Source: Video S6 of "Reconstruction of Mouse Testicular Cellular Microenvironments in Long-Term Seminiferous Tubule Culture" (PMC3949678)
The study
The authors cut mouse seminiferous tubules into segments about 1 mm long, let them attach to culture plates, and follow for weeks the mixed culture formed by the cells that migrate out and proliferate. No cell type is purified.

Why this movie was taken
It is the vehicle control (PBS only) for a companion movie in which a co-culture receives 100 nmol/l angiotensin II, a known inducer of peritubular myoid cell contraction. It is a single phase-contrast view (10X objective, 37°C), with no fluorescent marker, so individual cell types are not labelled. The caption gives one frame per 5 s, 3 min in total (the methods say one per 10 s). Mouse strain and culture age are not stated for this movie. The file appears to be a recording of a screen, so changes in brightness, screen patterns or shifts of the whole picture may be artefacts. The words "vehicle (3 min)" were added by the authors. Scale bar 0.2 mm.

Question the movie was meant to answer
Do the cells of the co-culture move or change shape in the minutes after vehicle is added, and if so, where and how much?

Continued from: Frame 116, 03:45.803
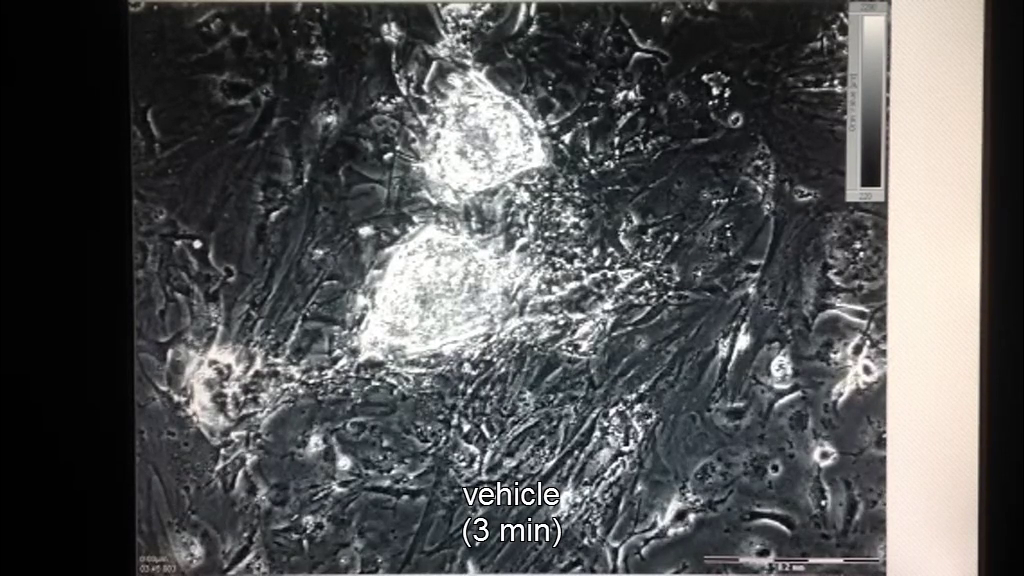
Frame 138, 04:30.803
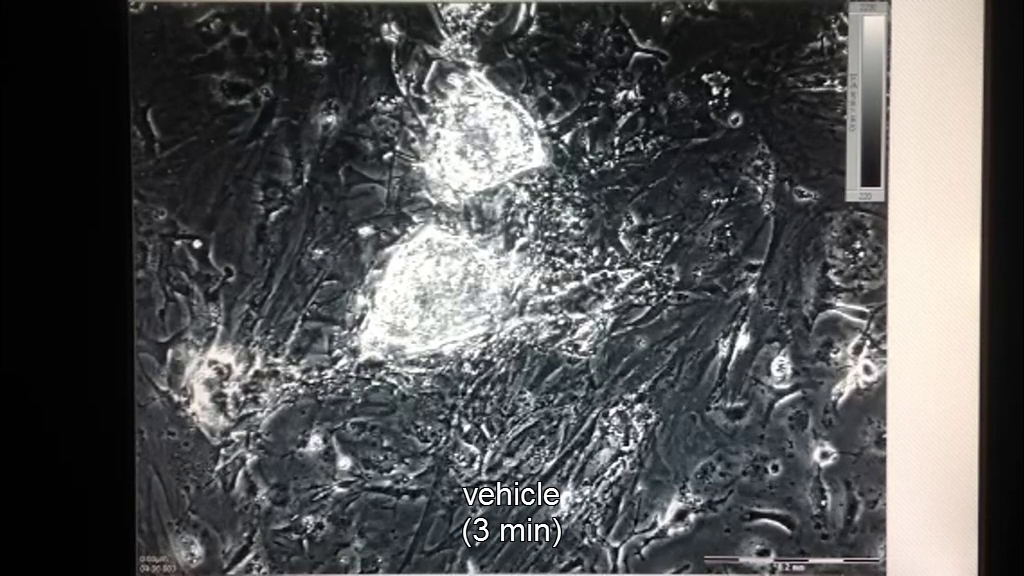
Local remodelling goes on for about another 15 s, or 110 s in all, while the large structures stay put. The slim strand beside the rounded cells keeps its new position and creeps slightly further, its fan of folds still drawn to one point. The other rounded cell next to it, compact at first, has widened at its base and sends a short process sideways over the flat cell below.

The upper dense mass keeps its pointed corner and the lower mass its sloping margins. The granular cells beside the gap hold their arrangement, and the myoid-like cells spreading from the lower mass neither shorten nor shift. Brightness varies within the masses without any accompanying movement of their edges.

The longer time weakens the case for slow contraction of the main bundles, because even gradual shortening should by now have displaced their ends or tightened a mass. The fan shows that a movement of a few micrometres is visible here when it happens. Crawling at about a micrometre per minute would total only about 2 µm, so slow migration of the network cells remains possible, as do brief twitches between exposures.

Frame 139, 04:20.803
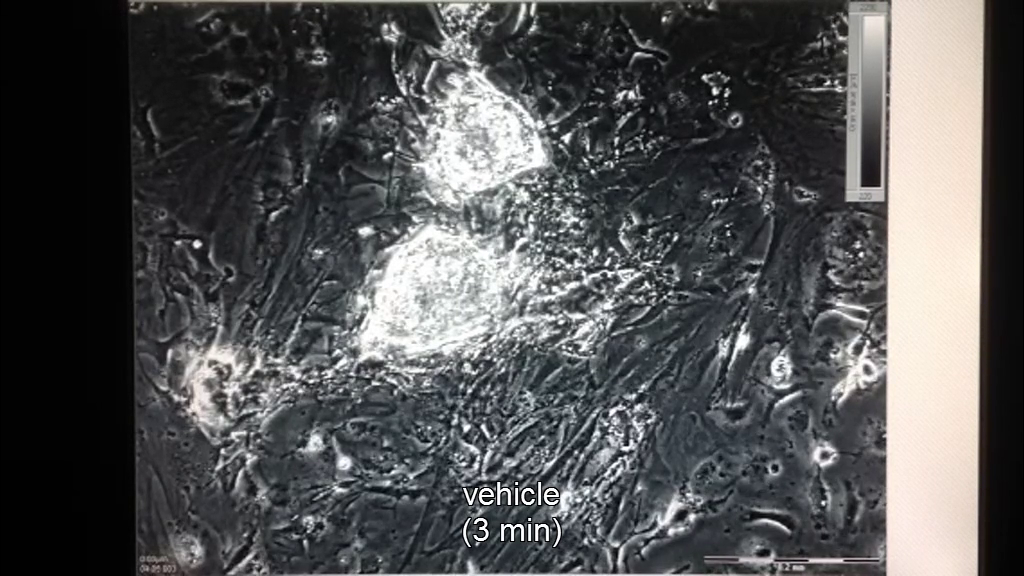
The network remains mechanically quiet over about another 5 s, now 115 s in all, with no contraction of the main bundles visible. The fine processes anchoring the upper mass to the thin, flat cells beside it stay straight and extended, and those cells keep their curved margins. The granular cells packed against the gap hold their positions, and the masses neither tighten nor separate. Differences in grain within them are no larger than the recording flicker.

Thin processes should stretch, slacken or shift if the mass they join tightened, so their steadiness fits resting myosin tension balanced by adhesion, although neither is measured. The fan of folds beside the rounded cells also keeps its shape, so the local pull has not been released: a brief twitch would have relaxed, whereas this one is being held. Sustained shortening over one to two minutes still looks unlikely in the main bundles.

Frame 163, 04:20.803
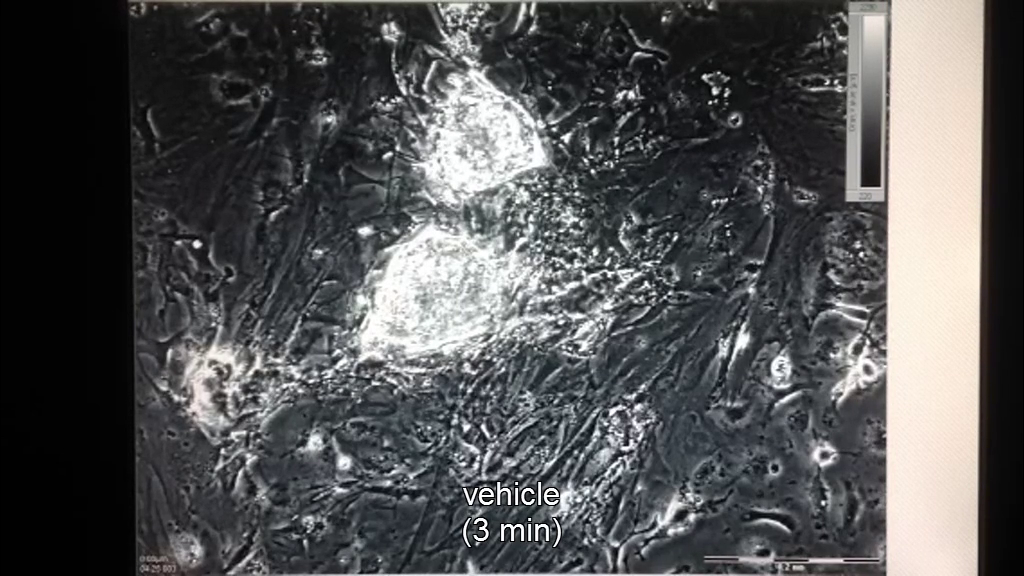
The main bundles and both masses stay mechanically quiet for about another 20 s, bringing the observed time to 135 s. The paired phase-bright, myoid-like cells keep their length and still end at the same dark, notched cell border, and neither mass tightens.

The flat cells around them are active. The bright edge of that notched border is being broken up by fine streaks, and dark granules in neighbouring flat cells have gathered into loose clumps. The curled refractile cell stays in place, but its open hook has become a compact coil since the first minute. The rounded cell that sent out a side process still extends it, and the slim strand beside it has crept about another micrometre with its fan of folds intact.

Where spindle cells taper onto a flat neighbour, a strong added pull should drag the border with them. It changes texture without being carried toward the spindle cells, which fits edge remodelling or ruffling better than a pull. Resting actomyosin tension held by adhesions therefore still fits the pair, while myosin activity remains unmeasured. Brief twitches between exposures and slow crawling of the long cells remain possible.

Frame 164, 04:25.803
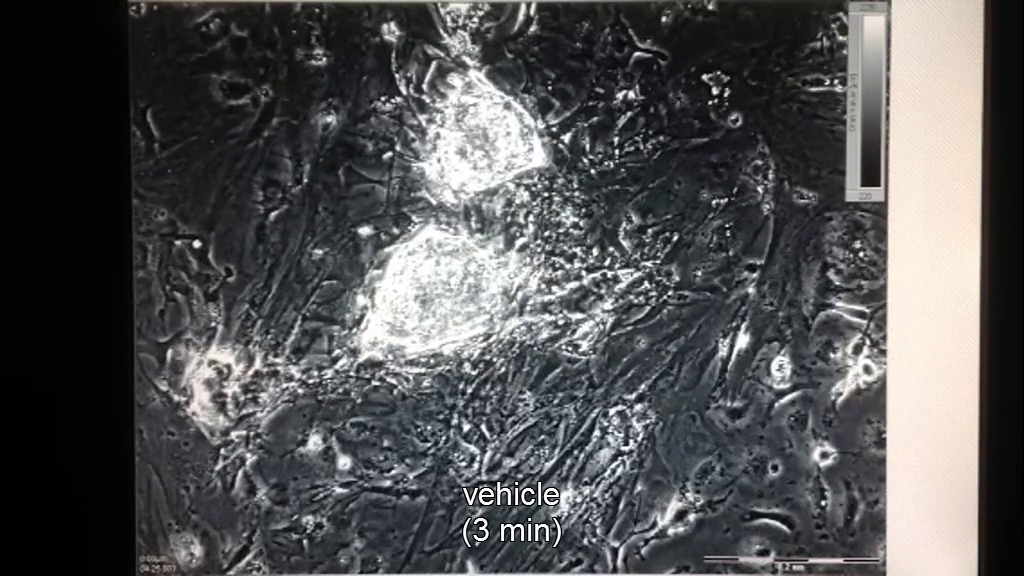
The culture shows no contraction, retraction or displacement here, and the clock reads 04:25 in both frames, so this is probably the same exposure again and the observed time stays at about 135 s. The thin, flat cells beyond the myoid-like bundles keep their faint curved borders, and the granules clustered in their cell bodies, probably around the nuclei, hold the same pattern. The bundles entering this region also keep their length and spacing.

The same granules have been rearranged since the first frames, in part into clumps, while the borders of these cells stayed nearly fixed. Granule movement is therefore large enough for this recording to resolve, and the match between these two frames reflects the repeated exposure. Vesicle or organelle transport along the cytoskeleton is the likely cause, and it shows that the flat cells are alive and active even though they are not being pulled. This frame adds almost nothing about slower contraction or crawling.

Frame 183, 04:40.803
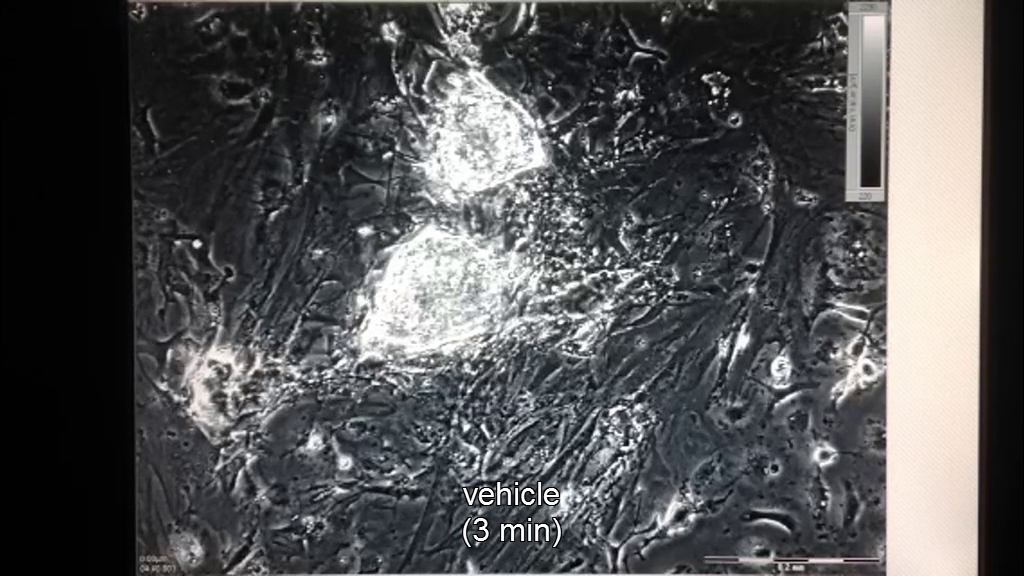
The main network stays mechanically quiet for about another 15 s, bringing the observed time to roughly 150 s. The myoid-like cells converging on the phase-bright pair keep their taper and spacing, and neither dense mass tightens. The streaked, notched border the pair reaches continues to lose its bright edge without being drawn along the spindle cells.

A contraction that built steadily in the bundles, even at a few percent of cell length per minute, should by now have moved the ends of the longest clear cells by several micrometres, so slow, sustained shortening of the bundles is unlikely. The slim strand beside the rounded cells is the exception. Over the last minute and a half its near end has moved about 4 µm toward its far end, with the shift fading to nothing some 100 µm along, so the strand has shortened by about 3%. Myosin activity is probably near its resting level in most cells, with one small site contracting or losing its grip, though neither is measured.

This baseline for the angiotensin II movie is therefore quiet as a network but not motionless, and one field cannot show how much cultures vary.

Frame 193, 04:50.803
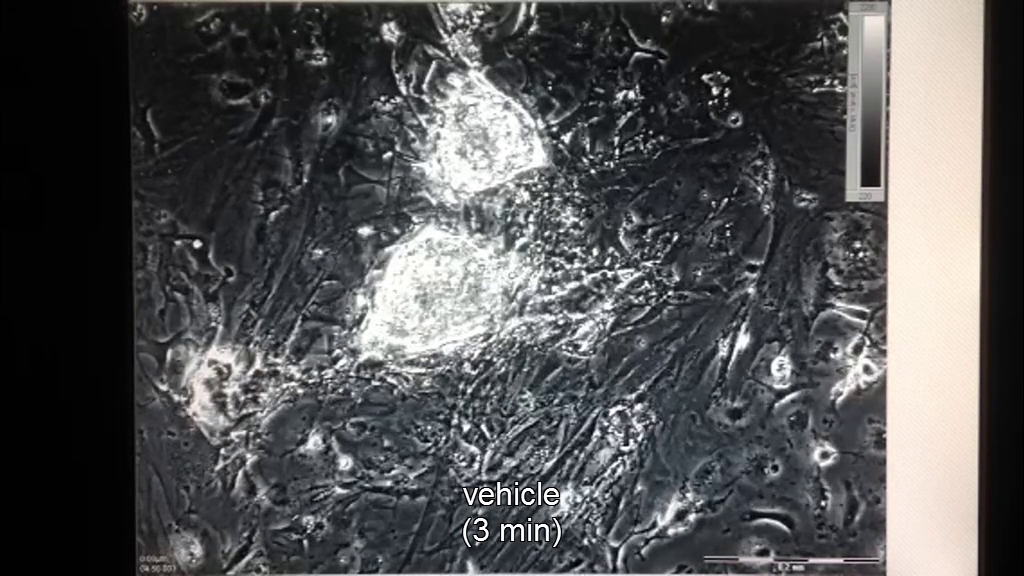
The main network stays mechanically quiet for about another 10 s, bringing the observed time to roughly 160 s, close to the full three minutes of the test. The lower dense mass looks slightly brighter inside. A mass being squeezed by the cells around it could also brighten by thickening, but it should narrow and draw in its margins. Instead its sloping edges and the myoid-like cells packed beneath it keep their positions, so the brightening is best read as a recording change.

The mass is probably still held by resting actomyosin tension balanced against its anchorage to neighbours and dish. A small contraction confined to its saturated interior would be hidden, so the evidence against shortening remains strongest for the thin, well-resolved bundles around it. The fan of folds beside the rounded cells is still held at the end, with no sign that it relaxes, so the local pull has lasted more than a minute. This extra interval changes little about slow crawling or brief twitches.

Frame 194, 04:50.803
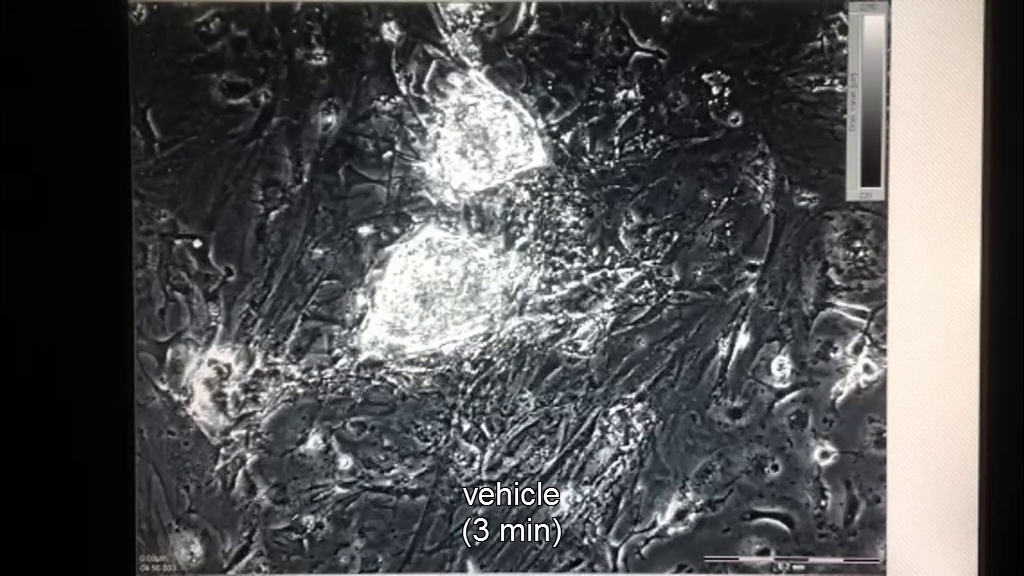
The culture shows no contraction, retraction or displacement here. The clock still reads 04:50.803, so this is probably the same exposure recorded again, and the observed time remains at about 160 s. The phase-bright, myoid-like pair keeps its taper and separation. The two straight, bright edges of the flat cell beside the branched refractile cell stay parallel, and the small rounded cell keeps its thin process extended.

Straight edges like these are probably thickened or taut cell margins held between adhesions. Extra pull from a neighbour should bend or shift them, while failing adhesion should let them slacken. Their steadiness fits resting actomyosin tension balanced by anchorage, but a repeated exposure cannot test that balance any further. For this field in PBS, sustained shortening is unlikely in the main bundles and masses. One slim strand pulled locally by a few micrometres, and several flat and rounded cells remodelled. Brief twitches between exposures, force without shortening and slow crawling remain possible.

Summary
The culture is a mixed network of cells that left tubule segments. Long, aligned myoid-like cells run past two dense masses, probably clustered tubular cells, and out to flat, possibly Sertoli cells. From other work, angiotensin II contracts myoid cells through AT1 receptors, calcium and myosin light chain kinase. PBS supplies no such agonist.

The frames span about 160 s, from 02:10 to 04:50, with a new image about every 5 s. The network holds: nine tenths of the field away from the caption moves by less than about 0.5 µm, the masses keep their outlines and separation, and the main bundles keep their length and contacts.

Single cells do not hold still. From about 03:20 a slim strand beside two rounded cells is drawn a few micrometres toward its far end, and the process at its near end opens into a fan of folds that stays to the end. One rounded cell draws back from the fan and the other sends out a side process. A curled refractile cell coils up, a small granular cell pulls in its tip, a clump at the tip of the upper mass spreads, and granules in flat cells regroup.

Resting actomyosin tension is probably balanced by adhesion in most cells, but force, calcium and myosin activity are not measured.

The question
The movie answers it largely. After vehicle there is no coordinated contraction of the masses, the main bundles or the field, but there is local movement. The clearest is the strand, whose near end shifts about 4 µm between 03:15 and 04:50, fading to nothing some 100 µm away, a shortening of roughly 3%. The frames near 03:20, 03:35, 04:00 and 04:50 show it best.

The angiotensin II movie is a useful contrast: over a similar number of frames, almost half of its field moves by more than about 1 µm, and the cluster margin moves inward, against 1–2% of the field here. It is a different field, so this does not separate drug from culture variation.

Brief twitches between images, movement inside the saturated masses and crawling below a micrometre per minute could be missed. The moment of PBS addition is not shown, so the local changes cannot be tied to it, and an early response cannot be excluded. In living mouse testis, contractions come in active periods separated by quiet spells of several minutes (PMC7840184), so 160 s could fall within one. One field without cell markers gives no variability or cell identity.

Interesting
1. One strand shortens slightly and folds its end into a fan while its neighbours stay still. It could be a spontaneous contraction of one myoid-like cell, or the loss of an adhesion that lets resting tension recoil. High confidence in the movement, low in the cause. Image calcium and smooth-muscle actin at higher magnification, with traction force and with blebbistatin.

2. Granules in the flat cells regroup into clumps while the cell borders barely move. They are probably vesicles or lipid droplets carried along the cytoskeleton, and they show that the still network is alive. High confidence in the movement, low in the identity. Stain lipid, lysosomes and SOX9, and repeat with nocodazole.

3. The upper mass keeps a pointed corner and a nearly straight edge even while a clump at its tip changes shape. Peripheral myoid-like cells may hold it taut, since free aggregates tend to round up; a stiff tubule remnant could look similar. Moderate confidence in the shape, low in the cause. Laser-cut the corner and measure recoil, with and without blebbistatin, then stain smooth-muscle actin and laminin.

